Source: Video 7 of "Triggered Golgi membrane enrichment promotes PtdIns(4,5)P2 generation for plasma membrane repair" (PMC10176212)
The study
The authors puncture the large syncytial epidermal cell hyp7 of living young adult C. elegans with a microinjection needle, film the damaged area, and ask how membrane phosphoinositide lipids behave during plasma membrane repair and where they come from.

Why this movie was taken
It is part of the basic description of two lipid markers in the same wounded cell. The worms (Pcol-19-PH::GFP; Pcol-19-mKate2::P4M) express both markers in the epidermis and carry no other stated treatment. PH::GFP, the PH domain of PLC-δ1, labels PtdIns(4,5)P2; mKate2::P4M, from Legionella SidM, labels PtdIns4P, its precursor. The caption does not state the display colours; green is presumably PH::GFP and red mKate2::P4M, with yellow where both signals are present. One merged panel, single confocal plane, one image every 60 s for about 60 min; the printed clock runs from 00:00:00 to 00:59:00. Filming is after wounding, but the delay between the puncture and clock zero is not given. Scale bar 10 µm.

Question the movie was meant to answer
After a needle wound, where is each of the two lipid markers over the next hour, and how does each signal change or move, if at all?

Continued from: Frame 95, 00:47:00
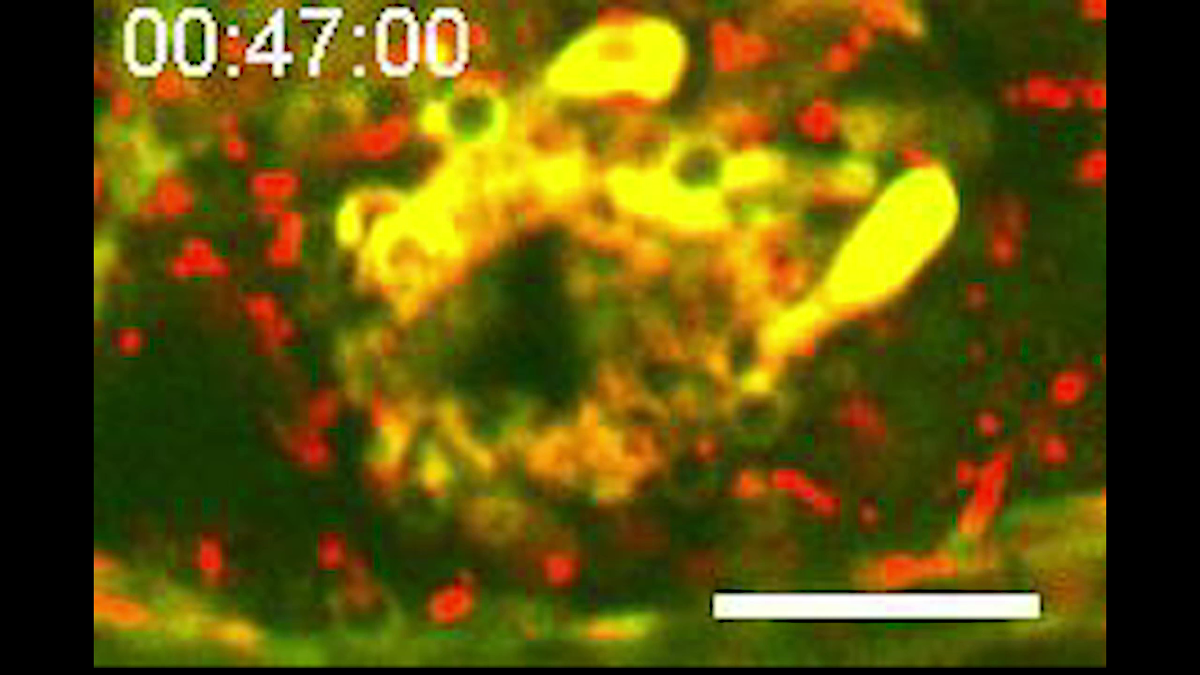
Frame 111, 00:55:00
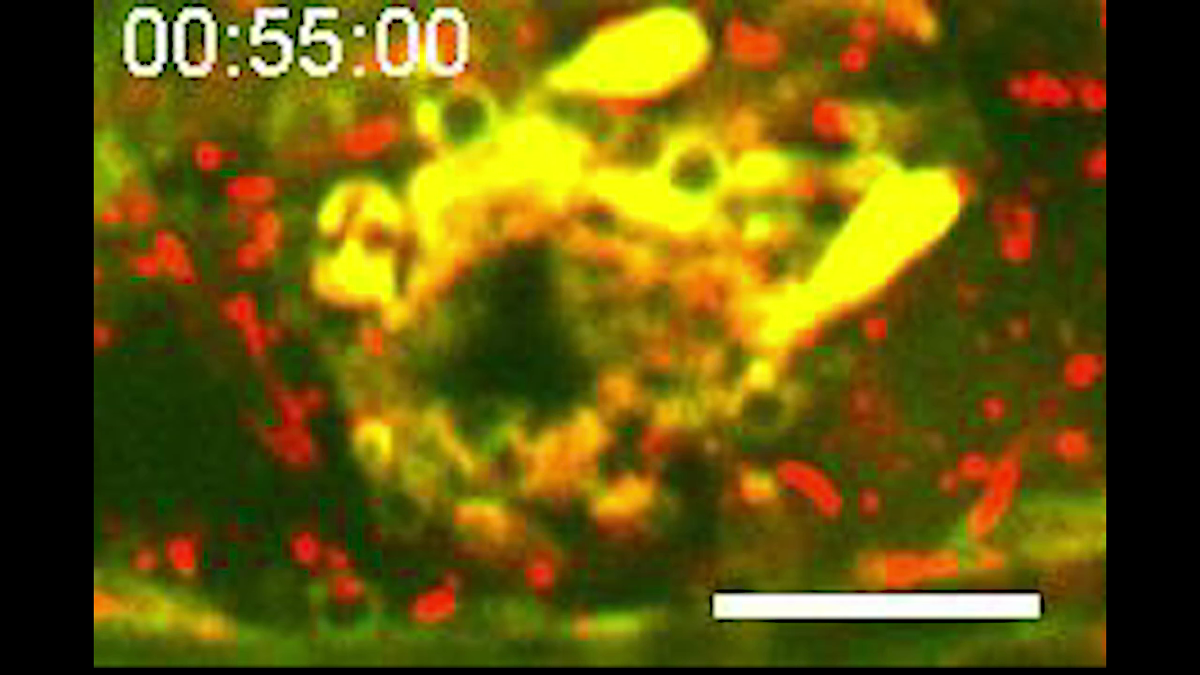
Hyp7 keeps packing membrane carrying both lipids around the brighter side of the wound, without closing the gap, still about 4.5 by 5 µm. There, the patchy rim brightens a little in PH::GFP at 51–52 minutes and becomes a more solid band just over 2 µm thick, while its inner margin stays P4M-leaning. The tapered body's strand thickens. The body beyond the rim loses its interior patch and lengthens. Added or more densely folded membrane would explain these changes as well as PtdIns(4,5)P2 synthesis would, and saturation hides the ratio.

The hooked flank cluster opens lumens at 49–53 minutes, and the lumen nearest the rim lengthens into a cleft that nearly separates cluster from rim by 55. Puncta and rim nearby end these last two minutes almost where they began, so tissue movement does not account for the cleft. Local remodelling of folded membrane, possibly a start of scission, or a changed slice through the folds could.

The opposite rim breaks into clumps. Small rings near the bright rim persist, suggesting stable vacuoles or tubules, and distant P4M puncta remain largely PH::GFP-free.

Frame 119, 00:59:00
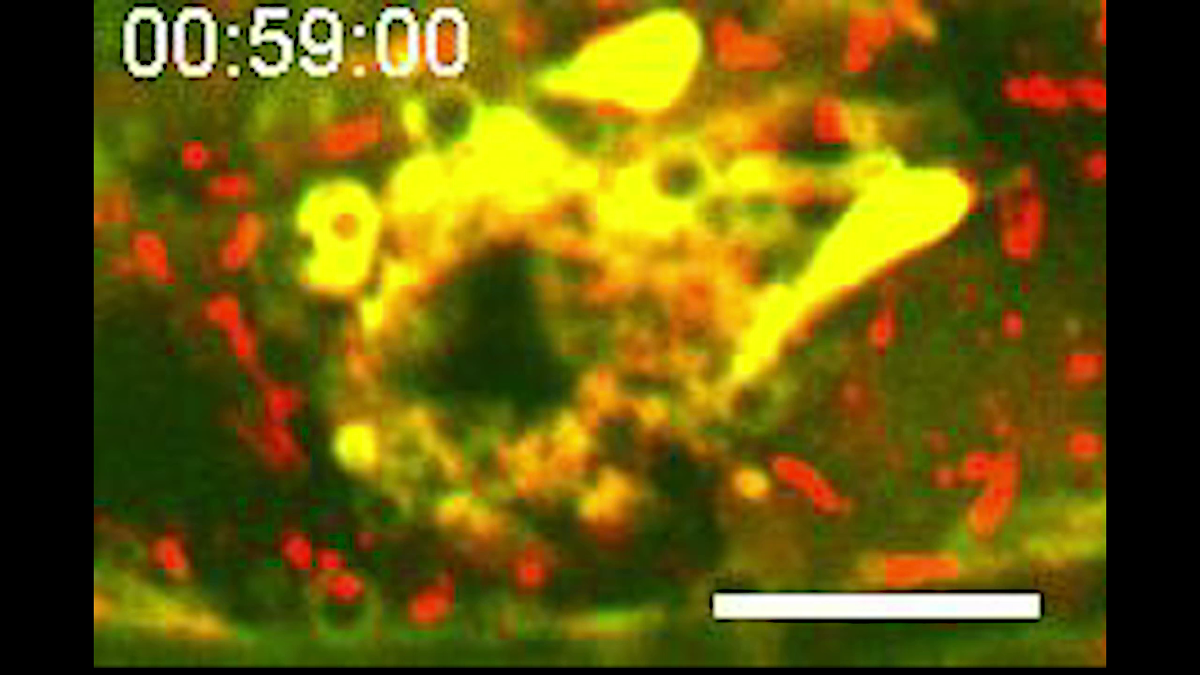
Hyp7 is still compacting its outer repair membrane at the end of the hour, and the gap remains about 4.5–5 µm across. The hooked flank cluster fills its remaining notches by 57 minutes and closes by 59 into a body about 3.5 µm long, strong in both markers around a small P4M-leaning core; the dark cleft along its rim side remains. This could be a curled sheet sealing around PtdIns4P-bearing material, or folds stacking in the plane. On the opposite rim, a small ring loses its lumen and becomes a bright dual-marker spot. The tapered body lengthens from about 8 to over 9 µm by 57 minutes as its wound-facing tip joins a neighbouring small profile, suggesting membrane merging or a dual-marker tubule coming into the plane.

The cluster's outward move in the last minute matches its neighbouring puncta and rim, so it is passive tissue movement, and its split from the rim has not progressed.

Distant P4M puncta stay largely PH::GFP-free. PtdIns(4,5)P2 enrichment therefore remains local to the wound for an hour, maintained by local synthesis, membrane delivery or both, or simply by retained folded membrane, which these markers cannot separate.

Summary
Hyp7 is one large shared cytoplasm, so a puncture endangers the whole syncytium. Its repair is known to need actin polymerisation and recruitment of ESCRT-III, the SNARE SYX-2 and the fusogen EFF-1 (PMC7855202). At clock zero, hyp7 had already surrounded a 6–7 µm marker-poor gap with clumped, ring-bearing membrane carrying both PH::GFP and P4M. The gap lost about 40% of its area in the first 7 minutes. The weak arc filled by about 15 minutes, and the gap then stayed near 4–5 µm, so one plane gives no evidence of complete closure.

Afterward, hyp7 mostly rebuilt the surrounding membrane. A P4M-rich patch formed beside the rim from 16 minutes, peaked at 22–23 and broke into spots by 28. PH::GFP-rich, P4M-poor bodies sat beyond both flanks between 12 and 28 minutes. From about 24 minutes, a smear compacted into a flank body that was bright in both markers by 30. From 34 to 59 minutes, similar dual-marker bodies enlarged outside the rim, and small rings persisted among them. Local PtdIns(4,5)P2 synthesis, membrane delivery and folding could all contribute. Away from the wound, P4M puncta remained largely PH::GFP-free.

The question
Both markers are enriched around the wound from the first frame and stay there for the hour. They build up together: within 1–2 µm of the gap each rises by roughly a quarter to 40% over about 24 minutes, and 3.5–5.5 µm out each at least doubles by 57. Their overall proportion hardly changes. Much apparent change from P4M-leaning to dual-marker is brightening, because P4M reaches the display ceiling first. Real departures are local: the P4M patch at 23 minutes, the PH::GFP-rich bodies, the P4M-rich strand at 42 and the late P4M-leaning inner margin. Neither signal replaces the other.

The movie answers partly. Location is clear. Amounts are not: there is no pre-wound frame, the display is merged and saturated, diffuse P4M also rises beyond one flank after 40 minutes, and this is one wound in one plane. In the companion movies, a general membrane marker accumulates with PH::GFP at another wound, so piled-up membrane accounts for part of the signal; GFP::PPK-1, the PIP5-kinase, also gathers at a wound, so local synthesis is plausible. The lipids' source is unresolved here.

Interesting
1. The strand is P4M-rich at 40–42 minutes and gains PH::GFP at 43–46. PtdIns4P membrane may be converted in place. Confidence is low to moderate, because inflow or focus could mimic this, and the flank body at 24–30 minutes shows no such order. In the same strain's other filmed wound, P4M fragments lie at the edge before PH::GFP does, which agrees. Unsaturated separate channels with acute PPK-1 inhibition would test it.

2. By 47–59 minutes, the gap's inner margin carries more P4M for its PH::GFP than the early rim did, whereas ring outlines farther out lean toward PH::GFP. Hyp7 may separate membrane domains by lipid-enzyme activity or trafficking. I am moderately confident of the pattern, not its cause, and the brightest outer bodies are too saturated to compare. Ratio imaging in z-stacks, with tagged PPK-1 and 5-phosphatases, could explain it.

3. Clear-lumened rings and large bodies persist although the gap hardly shrinks. Excess plasma membrane may be stored as vacuoles or folds after an earlier seal elsewhere in depth, or repair may be unfinished: ESCRT-III stays at needle wounds in this epidermis for many hours (PMC13762749). Persistence is fairly certain; this function is a guess. Correlative electron microscopy and extracellular dye, added at different times, would distinguish open folds, closed vacuoles and an unsealed wound.

